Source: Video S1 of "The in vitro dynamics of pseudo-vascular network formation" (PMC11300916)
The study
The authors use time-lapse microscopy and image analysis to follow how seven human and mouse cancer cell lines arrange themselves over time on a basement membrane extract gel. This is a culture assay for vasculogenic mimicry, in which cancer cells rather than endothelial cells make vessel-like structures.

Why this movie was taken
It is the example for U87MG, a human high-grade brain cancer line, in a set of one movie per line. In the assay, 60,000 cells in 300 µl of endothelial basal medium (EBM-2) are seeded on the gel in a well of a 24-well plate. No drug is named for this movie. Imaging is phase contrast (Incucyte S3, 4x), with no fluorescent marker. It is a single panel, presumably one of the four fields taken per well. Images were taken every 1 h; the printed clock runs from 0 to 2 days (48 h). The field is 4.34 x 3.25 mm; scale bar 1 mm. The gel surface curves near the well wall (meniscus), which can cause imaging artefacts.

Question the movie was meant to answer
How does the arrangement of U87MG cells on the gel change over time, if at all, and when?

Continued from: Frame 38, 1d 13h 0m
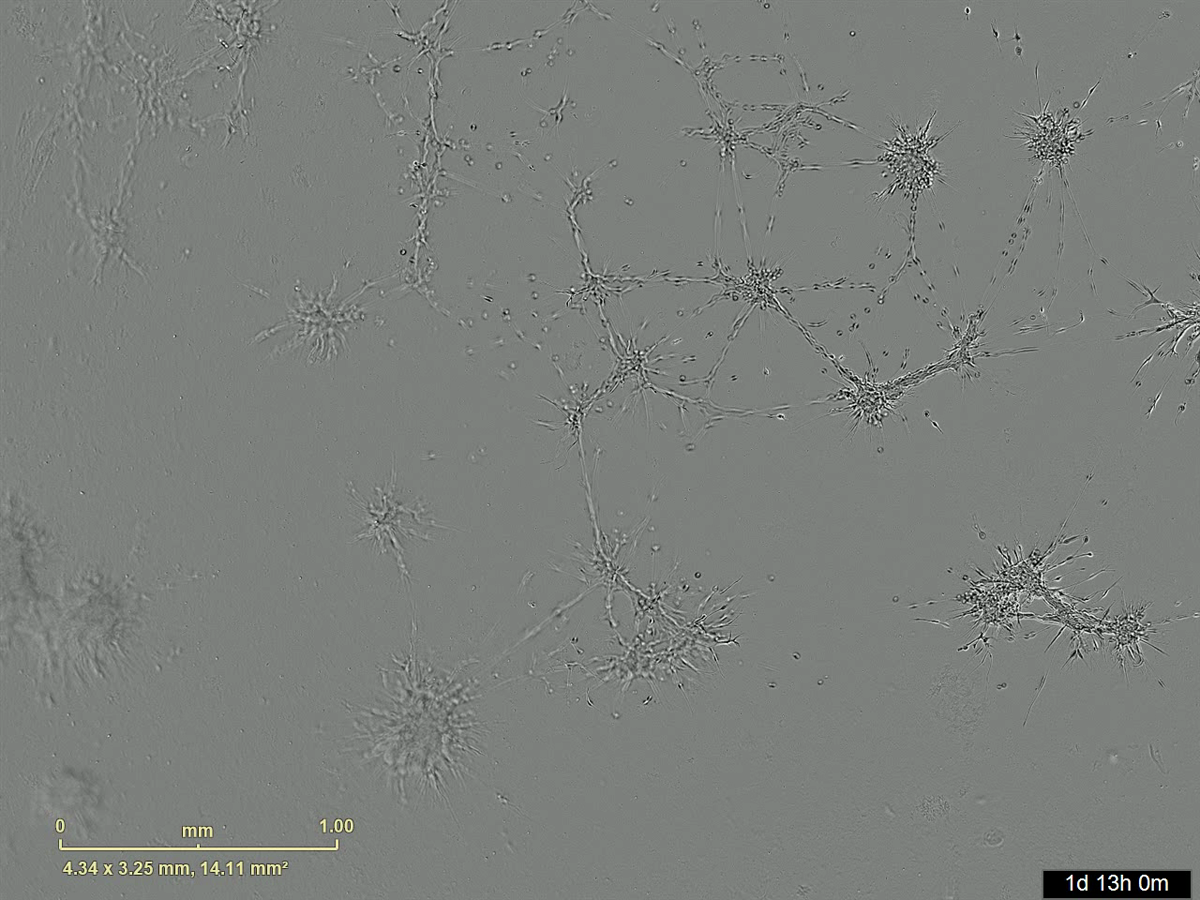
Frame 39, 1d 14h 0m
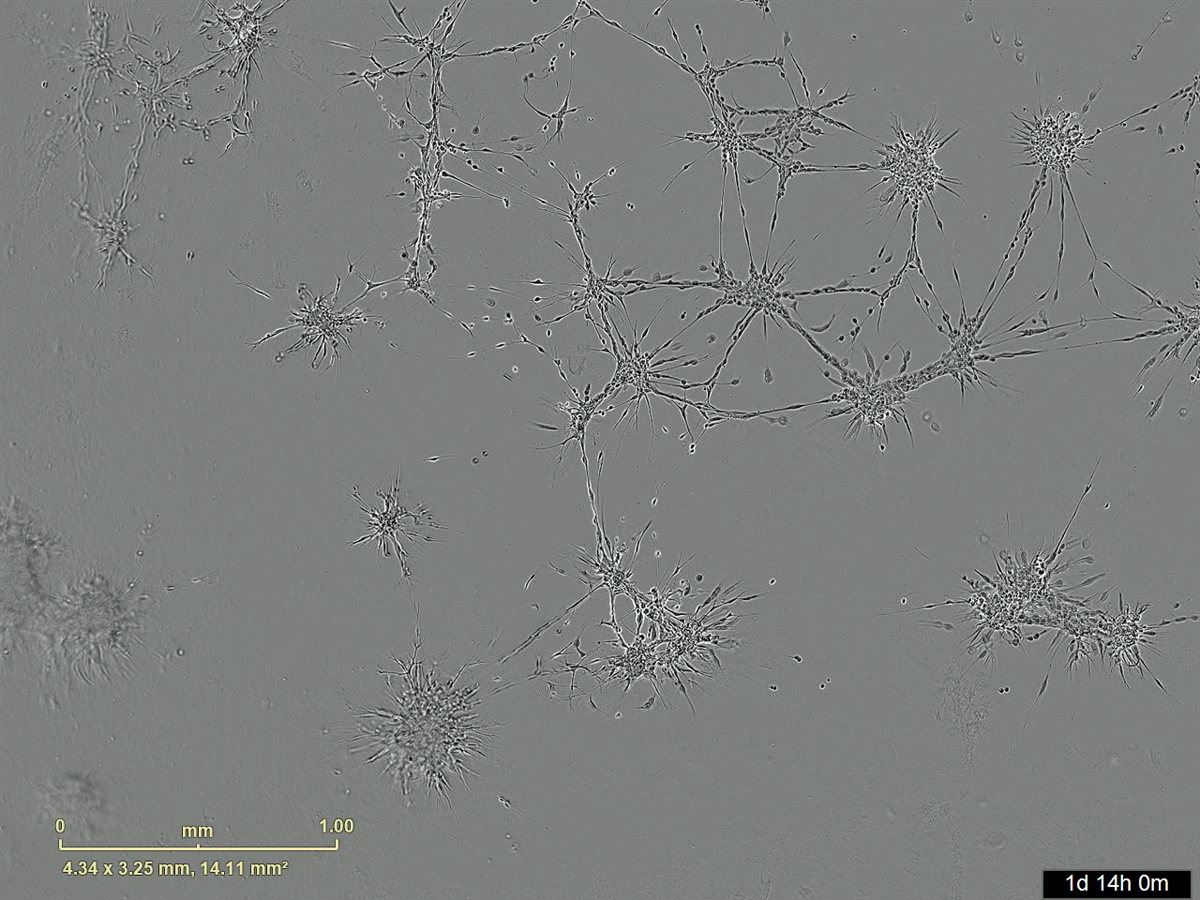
The glioma network has kept its layout over this hour. With focus restored, the links that seemed broken at 13 h prove continuous, including the cord to the outer hub. The cells still extend long, thin processes, supporting the view that the 13 h changes were optical rather than rounding or mass detachment.

The paired cords below the upper hub group also survive, as a few spindle cells spaced along fine processes. Some tethers can therefore persist with very few cells, probably because tension is shared among several anchors and adhesion holds locally. By contrast, no thread spans the former lower cable or the gap between the two large upper hubs, which strengthens the case that those bridges truly failed.

Contraction probably continues in the detached lower cluster farthest from the meniscus, where the slit between its strands now looks filled by cells, although refocusing may exaggerate this. The neighbouring cluster's small loop remains open, so closure is not uniform.

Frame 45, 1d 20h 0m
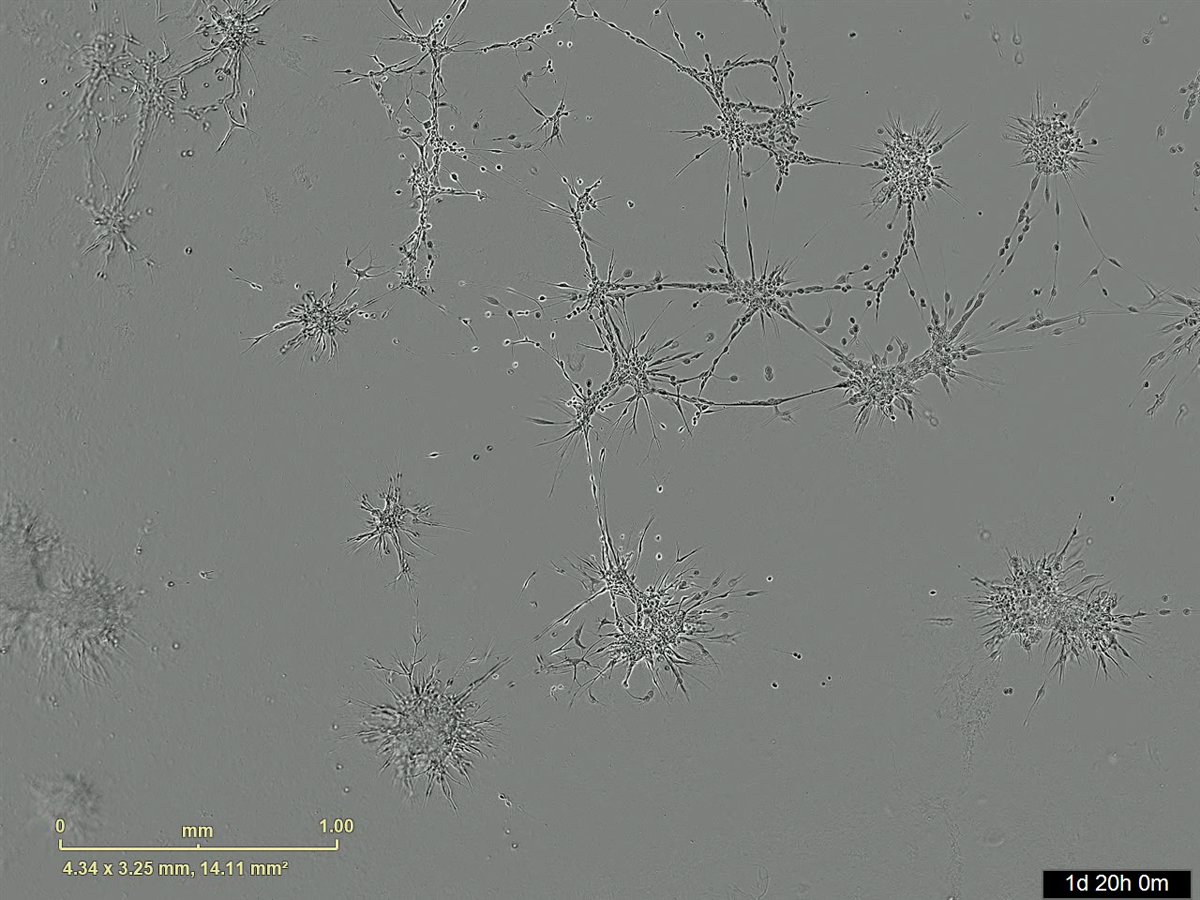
The glioma cells are still drawing into hubs, now emptying thick cords and narrowing the last small loops. The diagonal cord in the main mesh, several cells wide at 1d 14h, thins steadily to little more than a thread, while its lower hub and that hub's neighbour move closer, from about 0.37 to 0.28 mm apart. Cells probably join the hubs as actomyosin contraction and cell–cell adhesion pull them in.

The lower cluster's loop, open at 14 h, narrows gradually to a small gap by 20 h. Its strand toward the large aggregate parts in the last few hours, leaving a shortened free arm. The detached cluster's paired hubs pack into one broader mass, and its long arm shortens, supporting the compaction I suspected at 14 h.

Around the outer upper hubs, links are lost or reduced to separated spindle cells. The paired cords below the upper hub group still persist, so minimal tethers can outlast thicker bridges. The mesh survives, but increasingly as isolated clumps; slow thinning favours cell withdrawal over sudden rupture.

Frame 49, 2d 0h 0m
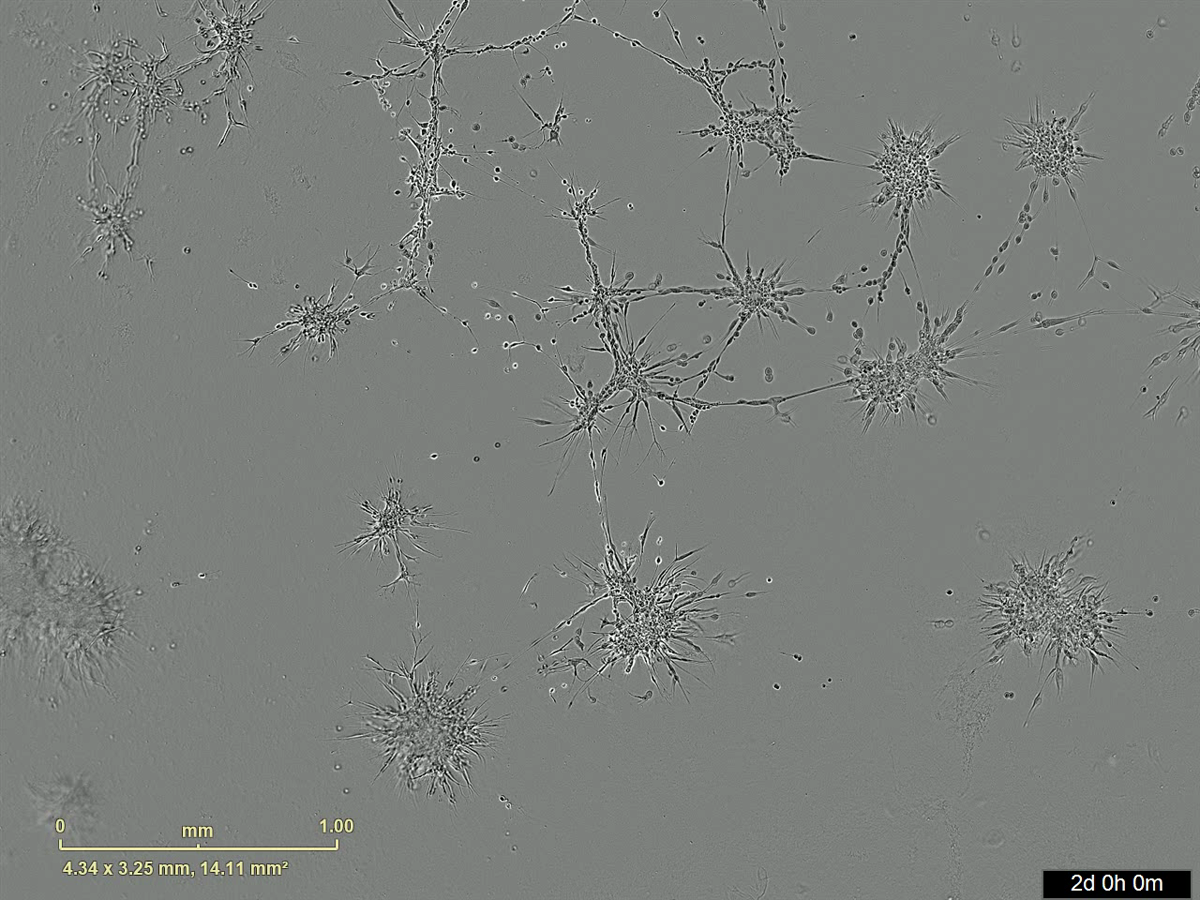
The glioma cells are still trading thin bridges for compact hubs, mainly in the first two hours of this interval. One of the paired cords below the upper hub group parts by 21 h and its stump shortens, while its partner holds. The diagonal thread between central and lower hubs is lost by 22 h, leaving stranded cells, and the lower pair of hubs draws closer, from about 0.28 to 0.21 mm apart. Outer cords are now spaced spindle cells with gaps. The detached two-lobed cluster rounds into one mass, as expected from actomyosin tension and cell–cell cohesion with little opposing pull. A small gap still remains in the lower cluster's loop.

Over 48 h, U87MG cells thus made a patchy mesh within about 6 h, coarsened it by 14 h, then mostly lost it to spiky aggregates joined by a residual mesh. The network was transient here, and nothing shows a lumen. More than half of the loose cells around the sparse chain are now round, against very few at 23 h on the first day. Some may be dying for lack of grip, but division also rounds cells, and no marker tells these apart.

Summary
U87MG glioma cells on basement membrane gel build a network and then largely consume it, probably through one process: integrin adhesion and actomyosin pulling gather cells along shared lines. At 0 h they are mostly single and about half are still round. By 2 h most are spindle- or star-shaped and form short chains, and by 5–6 h these join hubs into a patchy mesh, too fast for division to explain. Between 7 and 14 h small loops close and cells pack into nodes and thicker cords, so clearings widen. Thin strands are lost by 14 h where a dense sheet contracts out of view, and thick cords part at 15–17 h in crowded areas. From then to about 1d 11h bridges fail repeatedly, some retracting and others emptying slowly into hubs, while hubs merge. Compaction then slows. At 48 h spiky aggregates remain, some isolated and some tied into a residual mesh. Fibroblasts and carcinoma cells behave similarly on Matrigel, where long, narrow clusters break and retract and the gel moves with the cells (PMC6834294). Force, adhesion and death were not measured here, so the mechanism is inferred.

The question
The movie answers the question clearly for this field: the arrangement changes greatly, and the network is transient. Scattered cells (0 h) become a patchy mesh (5–6 h), which coarsens into a hub-and-cord network (9–22 h). Strands are being lost by 14 h and thick cords from about 15 h; by 1d 11h the long lower cable is down to a barely visible thread and the bridge between two upper hubs is gone. At 48 h compact aggregates dominate, although part of the mesh survives. The order is clear, but the boundaries are gradual and differ between crowded and sparse areas. The movie only partly answers for the line as a whole: it is one field, contrast is poor near the presumed meniscus, and no lumen can be assessed. U87MG also formed polygonal networks on Matrigel in another laboratory's 24 h assay (PMC6627137).

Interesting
1. Crowded areas tore and clumped first, while initially sparser areas linked late and kept much of the residual mesh. Local density may set both pace and lifetime. A dense sheet in good contrast also withdrew early, so poor contrast is not the whole explanation. I am moderately sure of the pattern but less of the cause: a contractile model predicts faster opening in sparser layers (PMC6834294), and the other crowded area lies near the curved gel. Graded seeding on flat gels would separate these.

2. Some thick cords emptied gradually, yet tethers of spaced spindle cells lasted far longer; one of the paired cords below the upper hub group still stood at 48 h. Load balance may matter more than cord width. The pattern is fairly clear, the explanation a guess. Nuclear tracking every few minutes, laser cutting and myosin inhibition would test it.

3. Stippled patches mark the gel from the first hours, before any hub compacts, so they are probably gel features rather than cell remnants. The one below the lower hubs moves roughly 50–90 µm toward the mesh between 19 h and 1d 11h, more on the side nearer the hubs, then stops, while a nearby fixed spot barely moves. This suggests the cells drag and strain the gel. Beads in the gel and myosin inhibition would test it.

4. Loose cells around the sparse chain turn from spindle-shaped to round: few at 23 h, more than half by 48 h. Loss of grip, death or division could explain it; a death marker and a nuclear label would tell.

